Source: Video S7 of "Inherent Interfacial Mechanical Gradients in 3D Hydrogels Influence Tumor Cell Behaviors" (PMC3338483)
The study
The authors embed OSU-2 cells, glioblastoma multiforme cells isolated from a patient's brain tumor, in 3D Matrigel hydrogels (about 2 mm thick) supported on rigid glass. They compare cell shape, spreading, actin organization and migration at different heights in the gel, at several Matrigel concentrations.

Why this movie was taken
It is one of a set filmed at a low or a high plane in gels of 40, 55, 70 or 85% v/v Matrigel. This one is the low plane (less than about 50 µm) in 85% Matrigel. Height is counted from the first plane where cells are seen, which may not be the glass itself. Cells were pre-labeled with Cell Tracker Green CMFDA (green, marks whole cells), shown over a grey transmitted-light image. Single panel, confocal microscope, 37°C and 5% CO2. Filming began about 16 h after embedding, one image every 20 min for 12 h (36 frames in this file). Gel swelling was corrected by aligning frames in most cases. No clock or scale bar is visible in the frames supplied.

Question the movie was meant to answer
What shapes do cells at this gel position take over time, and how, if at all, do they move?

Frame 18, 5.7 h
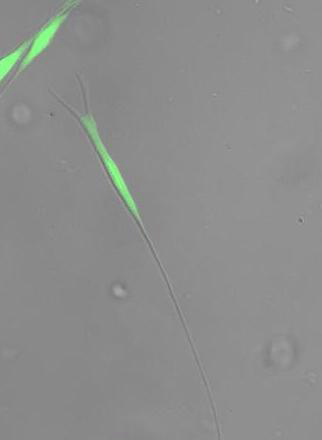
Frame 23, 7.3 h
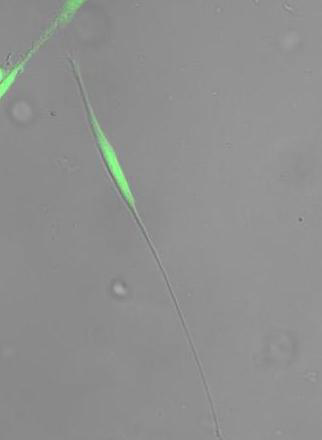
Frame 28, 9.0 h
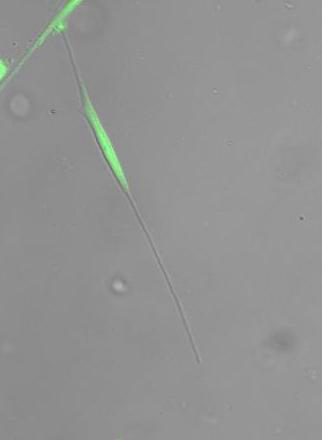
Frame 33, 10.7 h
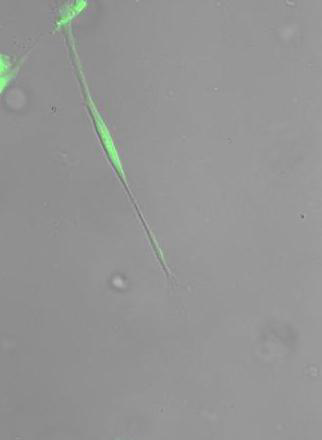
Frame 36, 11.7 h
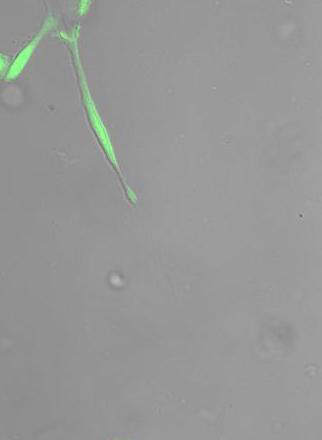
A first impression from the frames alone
A fork site becomes a kink that stays at one place in the gel for about 6 h while the cell moves past it. Seen: from about 5.0 h the fork sits beside the small dark particle. After one prong is lost at 6.0 h, a bend or shoulder stays close to that spot to 11.7 h, although the body advances and the tip moves far beyond. The broad dye-filled cytoplasm stops near there at 5.7-6.0 h and again at 8.0-9.0 h. A short spur appears there at 8.7 h, pointing roughly where the lost prong had run. Inference: the cell may keep a long-lived adhesion there, or the gel may have a fixed bend or narrow gap that shapes the cell and delays the bulky cytoplasm. The spur suggests an abandoned branch site stays competent for protrusion. The notes describe fork, shoulder and spur separately, not as one fixed site.

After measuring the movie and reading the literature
An old fork site may be briefly reused
One brain-tumour cell that lost one of its two front branches did not keep a fixed kink for six hours: the sharp corner smoothed out, and a small shoulder and a one-frame spur appeared near the old fork only later, when the broad body arrived there.

The cause cannot be tested here: there is no adhesion marker, labelled matrix or depth stack. What can be tested is whether the kink is there throughout. It is not: an edge corner lies near the old fork in 8 of 17 frames (20-36) of one cell.

A long glioblastoma cell low in a stiff gel forks at its front, drops one prong at about 6 h and advances along the other. The first reader saw a kink left at the fork, fixed in the gel to the end, and suspected a lasting anchor or a gap.

Gel movement was removed using four gel features followed through every frame, whose mutual error stays under 3 px. In that frame the fork ranged over about 40 px in the first 5 h before settling near the later site in frames 16-18. After the prong was lost, the 19-degree bend fell to a gentle one of about 10 degrees that lasted to frame 24, then mostly to a few degrees. Locally it then lies mostly within the range of the straight trunk, with frame 31 an exception. In frames 20-24 the best edge corner is never at the site, although the fits of frames 21 and 22 are too loose to exclude it.

A shoulder does return. In frames 25, 27-31, 33 and 34 its corner lies at 7-20 px, against about 5-13 for the last fork. A spur leaves this side in frame 27, the strongest such line after the loss, but by a modest margin, and a cruder test missed it.

The shoulder came with the broad dye-filled cytoplasm, whose front touched the site at frames 17-19, fell back, returned by frame 25 and hovered until 34. The whole body also paused at 29-34, after the tip had met a neighbour. The match is imperfect: frames 19, 26, 32, 35 and 36 have the front there or beyond without the corner.

I favour the ordinary reading: competing fronts, one retracts, the body follows the survivor, and a wide body meeting a thin process makes a shoulder near the old junction. A retained adhesion or a gel constriction remains possible. None of the five other movies shows the sequence; S3 has a loose parallel, a node on a trailing process that re-extends.

The passages read mention this movie only for bipolar shape and long processes, and the figures opened do not show the event. Front competition at forks is known from channels; what is left is one late spur in one cell.

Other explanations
1) A retained local adhesion or remnant at the fork (about 15%). For: 6 edge corners (frames 25, 27, 28, 30, 33, 34) lie within about 5 px of the last fork vertices; the spur leaves on the lost prong's side; S3 node. Against: frames 20, 23 and 24 exclude a corner there; one clear spur frame; no adhesion marker. 
2) A fixed bend or narrow gap in the gel holding back bulky cytoplasm (about 10%). For: the dye front halts near s = 10-13 and again at 13-24, and a gentle bend lasted to frame 24. Against: the front itself moved back in 20-22; the second halt is of the whole body after the tip met a neighbour from about 8.0 h. No matrix signal. 
3) Projection or change of depth (about 7%). Single plane, no z-stack; not excludable. 
4) Chance or compression noise (about 3%). The spur's line score leads only modestly (6.1 against 4.4) and the cruder test failed. 
The tests that would separate these (adhesion reporter, labelled matrix, z-stack, laser cutting) cannot be run on this file.

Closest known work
PMC10150694 (passages read), the nearest: neutrophil-like cells in forked channels. Same: two fronts compete, one retracts, the cell goes on along the other; 71% of cells reversed by light kept retracting the losing front to the apex before reversing. Differs: imposed channels, other cell type, forced reversal, no late spur after the body arrives. 
PMC7642122 (passages read): interneurons branch the leading process and move the body in the selected direction. Differs: neurons; no fixed-site claim in what was read. 
PMC5893312 (passages read): dynamic branched protrusions of cancer cells in 3D collagen. Differs: counts of branches, not reuse of a site. 
PMC6503361 and PMC6818150 (openings seen, not opened): glioma invasion in brain slices. 
Left as possibly new: a shoulder and one brief spur near an abandoned fork about 3 h after loss of the prong, in one cell. Nine searches found no such report, which does not prove absence.

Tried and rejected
Two-line centreline fit: knot unstable once the bend is small. Local-bend map: largest bends track the moving body taper, and the trunk control is noisy before frame 24. Row-wise left-edge threshold: too noisy from compression. Darkness beside the cell: failed to pick out the spur. Edge fits before frame 18 were forced toward the right prong by a mask and are not used. Microns: no scale bar.

